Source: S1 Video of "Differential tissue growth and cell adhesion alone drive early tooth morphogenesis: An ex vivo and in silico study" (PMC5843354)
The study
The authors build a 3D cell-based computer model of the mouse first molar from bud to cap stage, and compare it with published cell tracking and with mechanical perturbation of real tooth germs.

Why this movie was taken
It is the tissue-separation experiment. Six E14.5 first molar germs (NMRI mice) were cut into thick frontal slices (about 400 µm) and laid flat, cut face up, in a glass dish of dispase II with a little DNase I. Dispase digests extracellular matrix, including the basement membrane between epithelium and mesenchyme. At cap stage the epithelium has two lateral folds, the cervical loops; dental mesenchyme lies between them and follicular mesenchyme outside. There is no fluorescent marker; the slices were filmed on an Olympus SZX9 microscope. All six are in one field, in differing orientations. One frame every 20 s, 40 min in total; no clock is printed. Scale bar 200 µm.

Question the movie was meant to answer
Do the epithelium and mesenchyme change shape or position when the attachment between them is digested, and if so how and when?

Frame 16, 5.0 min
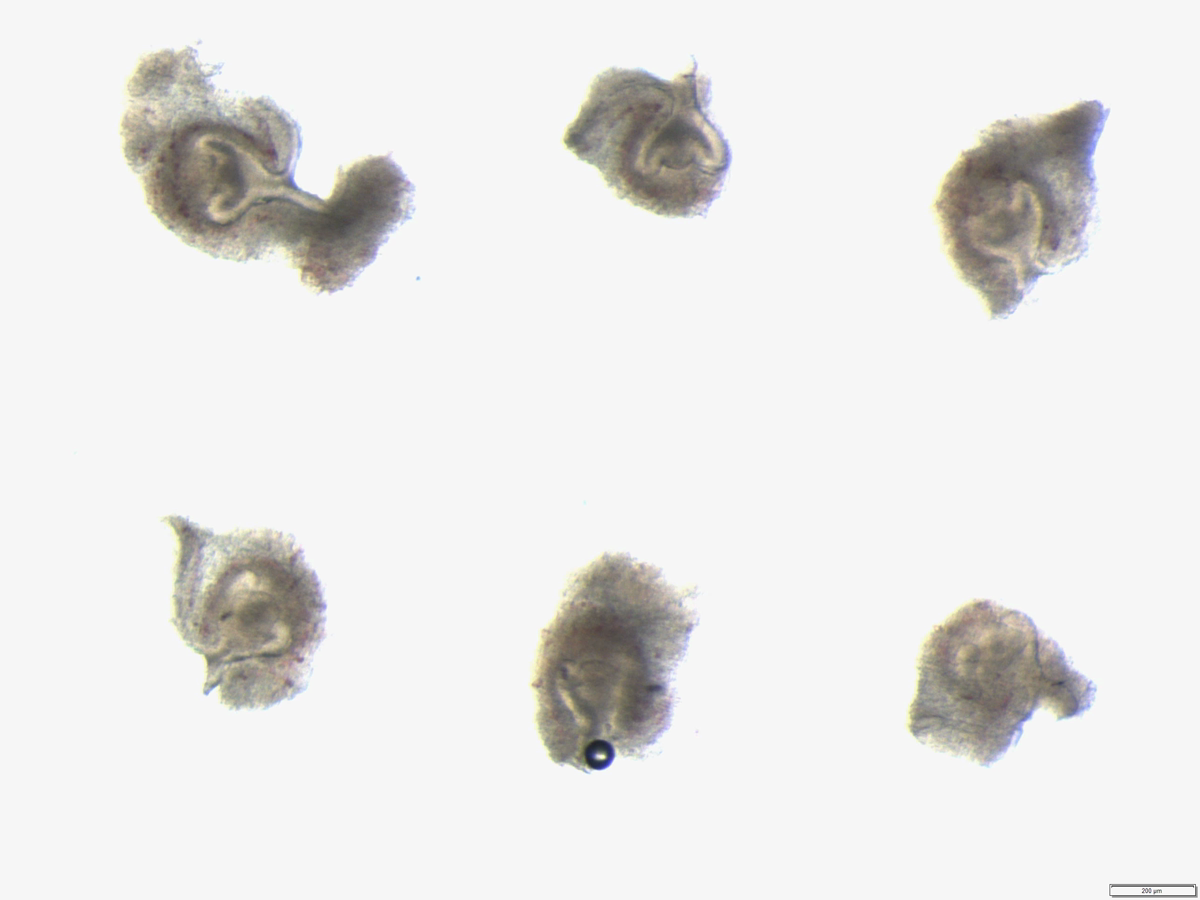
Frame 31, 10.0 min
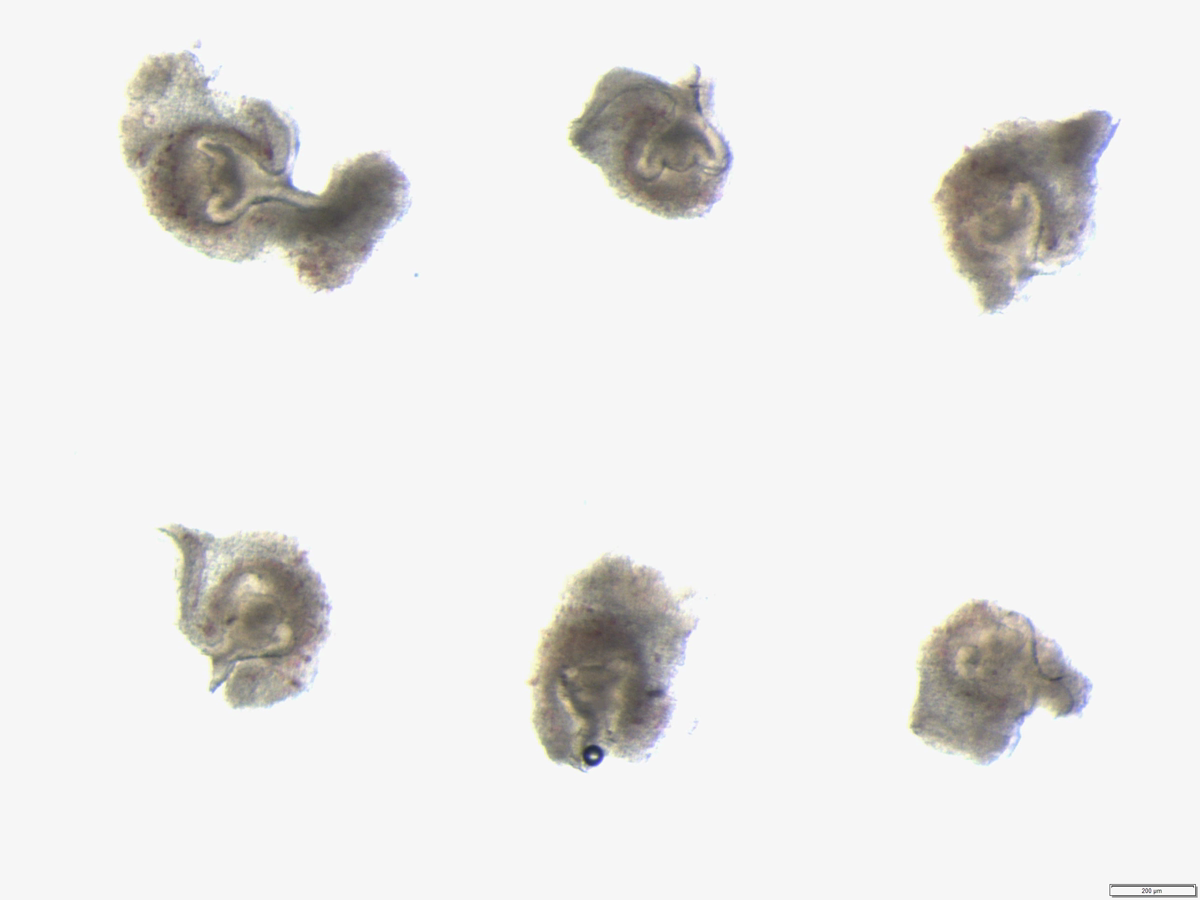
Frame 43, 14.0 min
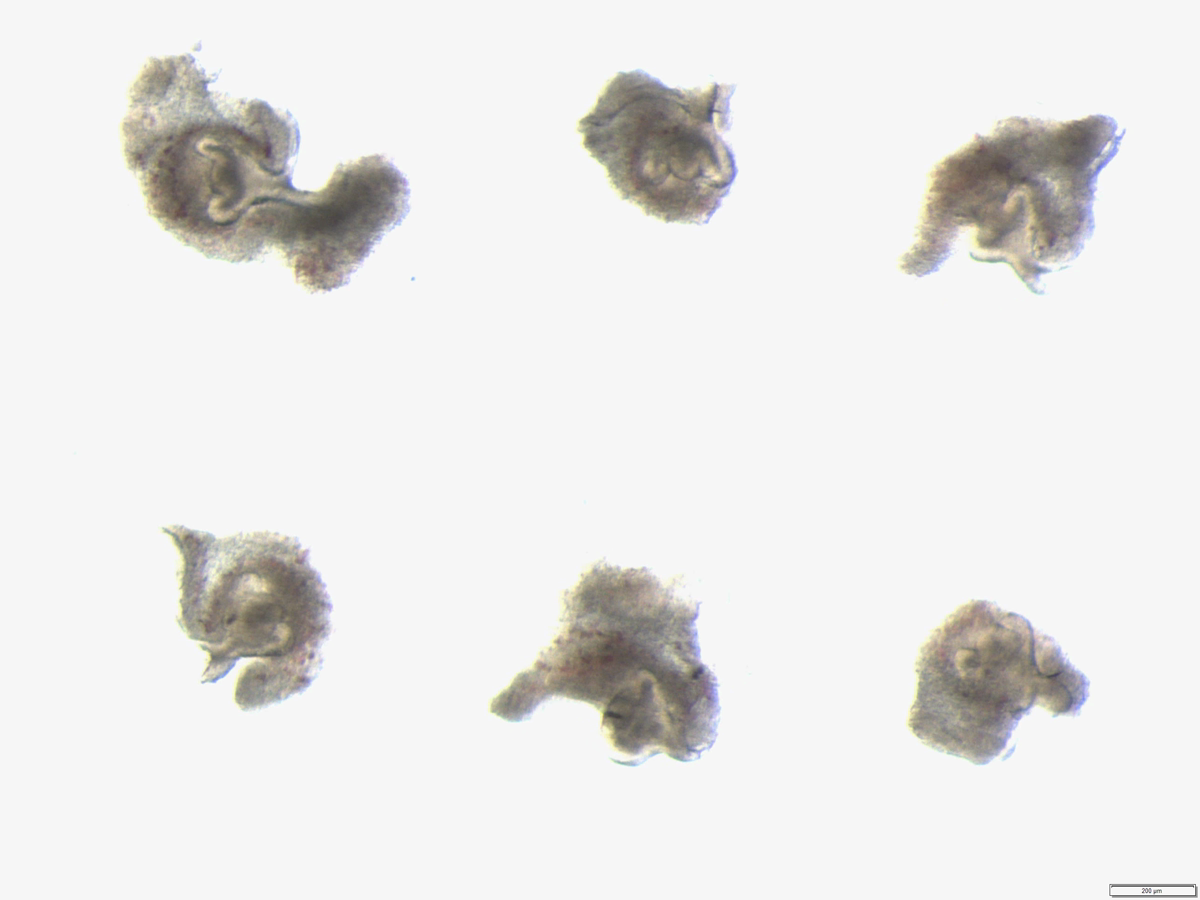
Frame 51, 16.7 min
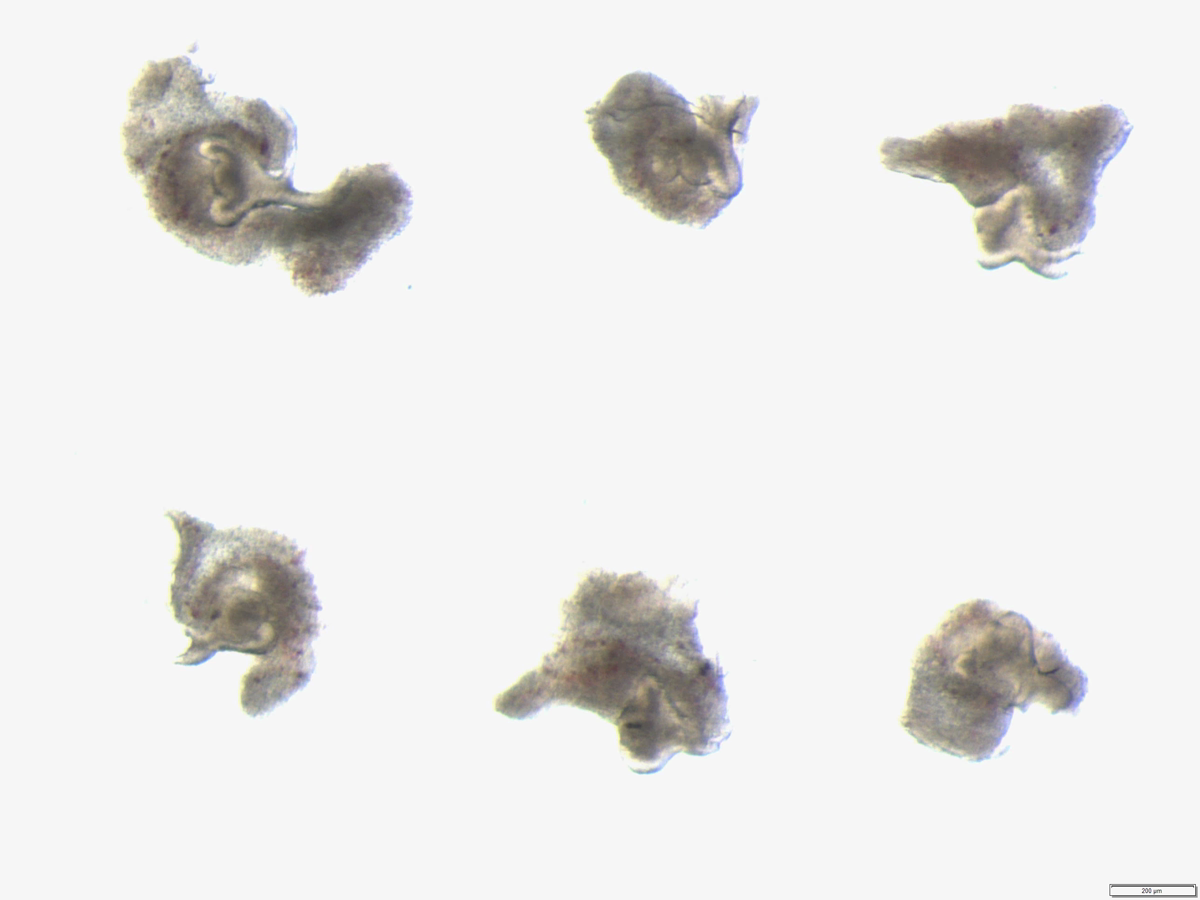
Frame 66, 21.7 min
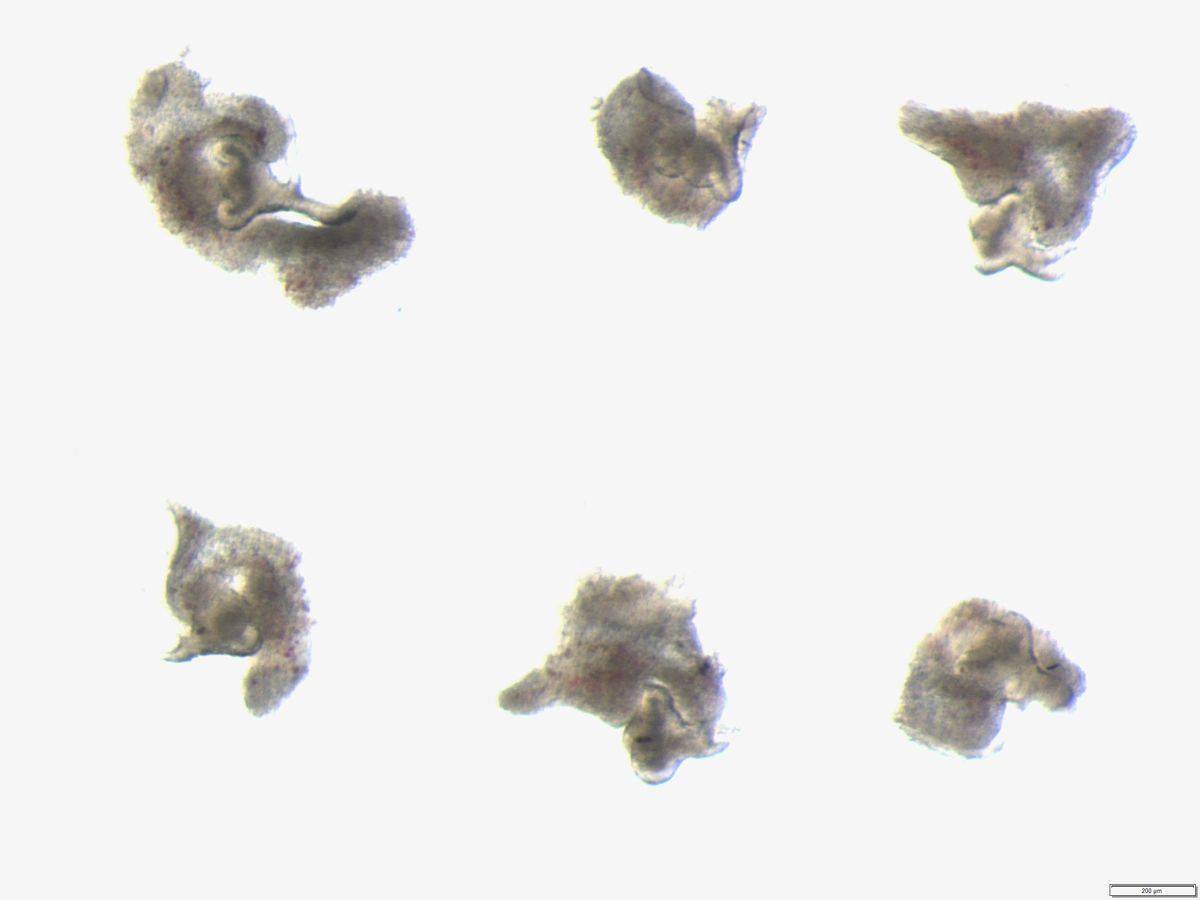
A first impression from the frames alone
Freed outer mesenchyme unbends until its outer margin is straight or slightly concave, reversing its original curvature. Seen: both flaps start wrapped around the cap with a convex outer margin. In the upper-right germ they end as a nearly straight to slightly dipped edge (16.0-21.7 min), and in the lower-middle germ with a concave corner between flap and main mass (12.3-14.0 min). Inference: tissue merely held in place would loosen where it lies. This shape suggests residual stress like that behind the opening angle of a cut artery, with the layer near the epithelium compressed or overgrown and the outer layer under tension or contracting. The background does not predict a reversal of curvature, and its size would be a direct readout of differential stress across the mesenchyme.

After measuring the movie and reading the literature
Freed tooth mesenchyme springs straight, as paper reports
When enzyme detaches the tissue wrapped around an early mouse tooth, that tissue springs open within minutes, and in two of six slices its bulging outer edge becomes straight or dented, which is a detail of the recoil that the source paper already describes and attributes to tension in the outer tissue.

At cap stage, follicular mesenchyme wraps around the outside of the epithelium. The first reader saw two freed flaps unbend until the outer edge was straight or dented, and read this as residual stress, as in a cut artery.

What cannot be tested comes first. Cause is out of reach: there is no enzyme-free cut, no inhibitor, no 3D view and no second movie. My attempts to measure strain by layer failed or came out against the reader's gradient: in the lower-middle germ outer, middle and inner chains shortened alike (0.94, 0.90, 0.92), and spot tracking broke down.

The observation itself holds in 2 of 6 germs. In the upper-right germ the margin turned through about 100 degrees before release, 70 at frame 43 and about 0 at frame 62, whatever threshold or trim I used; a slight concavity (-4 to -11) appears only late. In the lower-middle germ it fell from 45 to below zero by frames 38-42. Its late whole-margin angle depends on threshold, but the part next to the flap is concave at every setting, -35 to -48 degrees at frame 80. That concavity is chiefly one hinge. Two control margins drifted by up to about 20 degrees without losing their curvature. Two other germs opened but stayed convex, and two showed no such straightening by eye.

The best explanation is release of tension along the outer mesenchyme. Opening begins at detachment, is quick and then creeps, and in 2 of 2 germs continues across an open gap, so a pushing cervical loop is not enough. One E13.5 bud in dispase did not recoil. The paper's model, with tension in the outer mesenchyme, gives straight and in some panels flared arms, so the shape of the edge does not require an overgrown inner layer.

The source paper already reports the recoil in all six germs, shows it in Fig 9A, and proposes a buccal-to-lingual line of tension in follicular mesenchyme. It does not measure the mesenchymal margin. A later study removed the capsule by hand at a later stage, saw no change in the epithelium, and placed the shaping tension in the papilla; this limits what capsule tension does to the epithelium without contradicting the capsule's own recoil.

So this is a real detail of a reported result with a reported explanation. What is left is a curvature curve for two germs and the idea of an opening-angle assay.

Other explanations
1. Splaying cervical loop or papilla pushes the flap off. For: loops splay at the same time. Against: turning continues across an open gap in 2 of 2 germs. About 0.12 as main driver.
2. Enzyme-driven swelling or weakening of the newly exposed inner face. For: no enzyme-free control exists. Against: cut and outer faces were bathed from the start, bending begins only at detachment, one E13.5 bud did not recoil. About 0.10.
3. Out-of-plane tilt or twist of a thick slice. For: single 2D view; the lower-right block changes width and darkness; untested. Against: the flaps stay attached and swing as connected pieces. About 0.08 as main cause, and it may bias the angles.
4. Rounding by tissue surface tension. For: upper-middle mesenchyme rounds to a ball. Against: rounding makes a margin convex. About 0.05.
Stored elastic tension and active contraction during the movie cannot be told apart.

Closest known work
Nearest: PMC5843354 (source, opened): same movie, same recoil, same outer-tension explanation. Left as new: only a curvature curve for 2 germs and the untested opening-angle reading.
PMC12079774 (Piper and Green 2024, opened): dispase splaying at a later stage; removing the capsule by hand left epithelial shape unchanged, cutting the papilla made loops spring out with slow relaxation. It does not measure recoil of the capsule itself.
PMC5010284 (Morita 2016, opened at passages): dispase redirects epithelial loops at E14.5 and E15.5 but not E13.5; about epithelium.
PMC6761786 (Molar Bud-to-Cap Transition Is Proliferation Independent, opened at passages): cites these separations; cap formation without proliferation.
PMC4784948 (abstract only): suprabasal contraction at the placode.
PMC7385016 (abstract only): opening angle and residual stress in the left ventricle.

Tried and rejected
Optical flow and strain tensors: usable inside lower-middle tissue, unreliable at margins and in the upper-right flap, which jumps over 50 px in one frame. Template tracking of blood spots: S2 and M1 merged, N1 lost its target, discarded. Margin length as strain: rejected, end points not material. A check upper-right frames 100 and 121: tip rule jumped, replaced by checks. Lower-middle whole-margin angle at frames 62-80: depends on threshold, replaced by the segment next to the flap.

